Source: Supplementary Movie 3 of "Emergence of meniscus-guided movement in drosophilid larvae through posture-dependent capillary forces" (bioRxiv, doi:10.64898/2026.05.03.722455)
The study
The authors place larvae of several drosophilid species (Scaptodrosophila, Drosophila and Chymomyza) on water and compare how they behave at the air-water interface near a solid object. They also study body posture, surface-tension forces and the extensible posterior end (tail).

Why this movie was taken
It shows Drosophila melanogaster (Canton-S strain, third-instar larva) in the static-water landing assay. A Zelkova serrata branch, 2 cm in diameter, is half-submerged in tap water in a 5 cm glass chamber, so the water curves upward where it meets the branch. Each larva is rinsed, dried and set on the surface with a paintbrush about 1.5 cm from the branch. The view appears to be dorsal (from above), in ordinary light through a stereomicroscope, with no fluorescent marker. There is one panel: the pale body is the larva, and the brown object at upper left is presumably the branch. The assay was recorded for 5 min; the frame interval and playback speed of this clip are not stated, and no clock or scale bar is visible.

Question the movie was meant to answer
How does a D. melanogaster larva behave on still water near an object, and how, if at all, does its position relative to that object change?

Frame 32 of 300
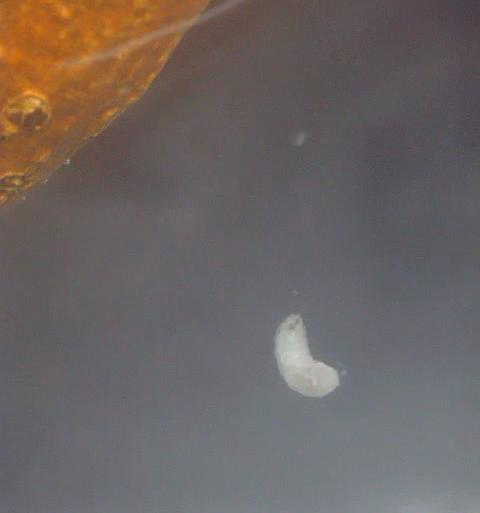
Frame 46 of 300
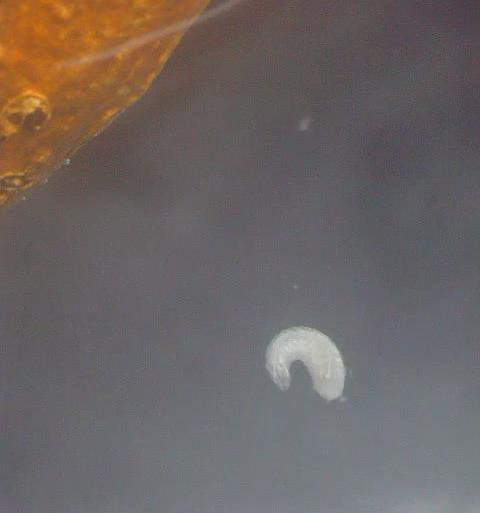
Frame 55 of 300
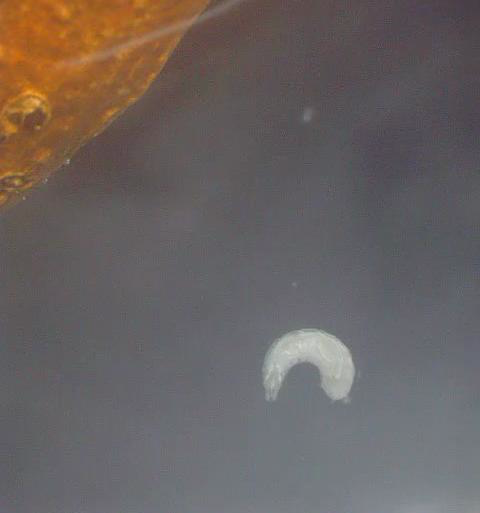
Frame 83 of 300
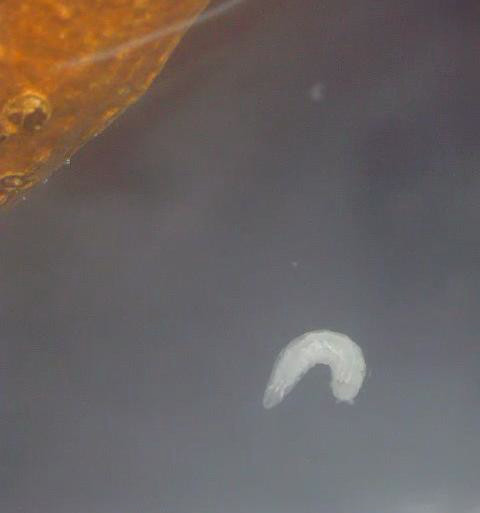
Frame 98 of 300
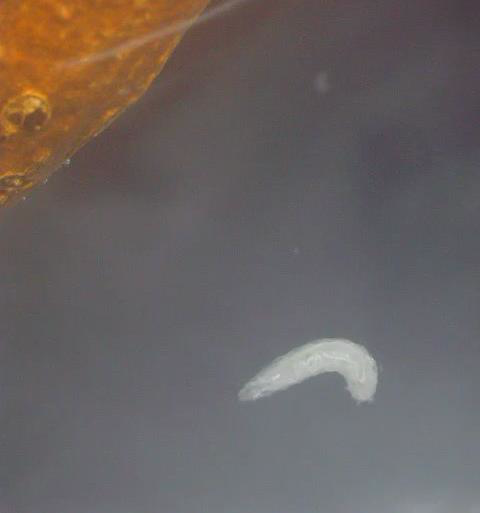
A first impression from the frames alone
The head tucks may be self-righting rolls: tracheal lines disappear before each tuck and return after it. Seen: before both tucks (frames 32-35 and 188-223) the long bright lines along the body are lost, dark mouthpart-like marks show at the tapered tip, and one bright mark sits on the tail half. After each tuck (frames 43-55 and 240-274) bright lines are again visible. Known: the main tracheal trunks are dorsal, and Drosophila larvae right themselves by bending the head and twisting. Inference: the larva may have rolled partly or fully off its dorsal-up position, and the tuck restores it. This goes against the summary's suggestion that the larva did not need to right itself. If so, melanogaster may be spending effort on a land-type righting programme that gets no grip on water, instead of holding a posture the meniscus could pull on. Foreshortening and thicker contracted tissue could also hide the lines.

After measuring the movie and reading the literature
Fly larva's head tucks: righting is unproven
Whether a fruit-fly larva floating on water tucks its head to turn itself right side up cannot be told from this clip: before the first tuck its back-side air tubes stay in view, before the second they are truly missing for a while, and in both tucks the breathing end of the tail appears to stay facing up.

Which side of this larva faced up cannot be measured directly: there is no side view and no dorsal or ventral mark, and the clip is the only D. melanogaster movie. Everything below concerns one animal and two tucks.

The first reader proposed that the head tucks are self-righting rolls, because bright tracheal lines vanish before each and return after it. Loss beforehand is confirmed for one tuck of two.

At tuck 1 the lines are visible to frame 28 and fade only as the head goes down, while projected length drops from 144 to 91 px. The longest connected ridge falls from 133 to 25 px over the same frames and recovers to 63. A hooked trunk end beside a dark dot, taken to be a spiracle, was followed in 37 of 37 frames. Nothing here suggests an inverted start.

At tuck 2 the lines are gone from about frame 178 to 230. Two short strokes remain on the tail half, persist through the tuck and lengthen into the line afterwards. Foreshortening is a weaker explanation here. In frames 188-218 the longest ridge is 26 px, against 49 px in 55 frames of the same projected length; a stricter threshold shrinks the gap to 24 against 28 px. Transverse bands on the front half could be ventral denticle belts, though a directional index did not single them out. A belly-up front before tuck 2 is therefore about as likely as not.

A self-righting programme is a further step that is untested. Against it, the tail mark stays in view through both tucks, and a third contraction with lowered head, frames 112-126, happens with lines visible. Near 110 and 169-176 the tail dots could not be made out, so a sideways roll of the tail between tucks is not excluded. On solid ground righting needs anterior dorsal contact (PMC13600696); whether a water film provides that is unknown.

The preprint describes tail-attached larvae with uncoordinated movements. Figure 1c shows silhouettes that hide the internal marks, and Supplementary Figure 1 shows only the set-up. Its lateral view of S. dorsocentralis shows a tail-anchored dip and lift. The paper says that species' sequence is absent in others; a dip-like part is seen here, without the S-shape. Filming from the side with marked back and belly would settle the question.

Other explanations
1) Front half belly-up before the tuck, brought back-up by a swing beneath the pinned tail: 0.5 for tuck 2, 0.1 for tuck 1. For: a check length-matched loss; transverse bands that may be ventral denticle belts; strokes on the tail side of the dark patch. Against: strict threshold shows little difference; the along/across ratio at 188-218 is 1.02, inside the range of other windows, so the bands are not confirmed; strokes lie on the tail side at 20-28 too, with lines visible.
2) Corkscrew self-righting programme triggered by inversion: 0.1. For: head-first bending; lines return after tuck 2. Against: lines present until tuck 1; tail mark kept in view in 2 of 2 tucks; on solid ground righting needs anterior dorsal contact (PMC13600696), and whether a water film supplies it is untested.
3) Focus or compression alone: 0.05. Changes span many frames and the tail mark stays visible; but blocky compression limits every fine feature.

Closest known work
Nearest: the source preprint 10.64898/2026.05.03.722455 (opened): same animal and tail attachment; it scores no body side and no dips in D. melanogaster. Left as new: only the description of a dip-like swing and the timing of line loss in this one larva.
PMC13600696 (opened, passages): third-instar righting, head-led, about 3-5 s, 180 degrees, needs anterior dorsal contact; cites Klann et al. 2021 (not opened) that gravity plays no role. Differs: solid substrate, known inverted start.
PMC6710004 (opened, passages): righting and miR-iab4 across larval stages; not on water.
PMC9958210 (opened, passages): swinging tails and unbalanced body on slippery surfaces; not a free water surface.
PMC5316934, PMC8192529 (search entries only): mosquito and dixid larvae held at the surface.

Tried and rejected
General ridge index and along/across ratio (0.88-1.15 in all windows): cannot separate lines from bands. Longest-ridge test: run as the missing test; it speaks against pure foreshortening for tuck 2 at one threshold, weakly at the other. First automatic track of tuck 1 locked onto an outline highlight and was discarded, then redone. Skeleton length fails near 121-131 where the curled body closes into a ring. Tail dots could not be made out by eye near 110 and 169-176, so the tail may have rolled sideways then and 'spiracles up throughout the movie' is not claimed. My earlier wording that no righting roll is needed was withdrawn as too strong.

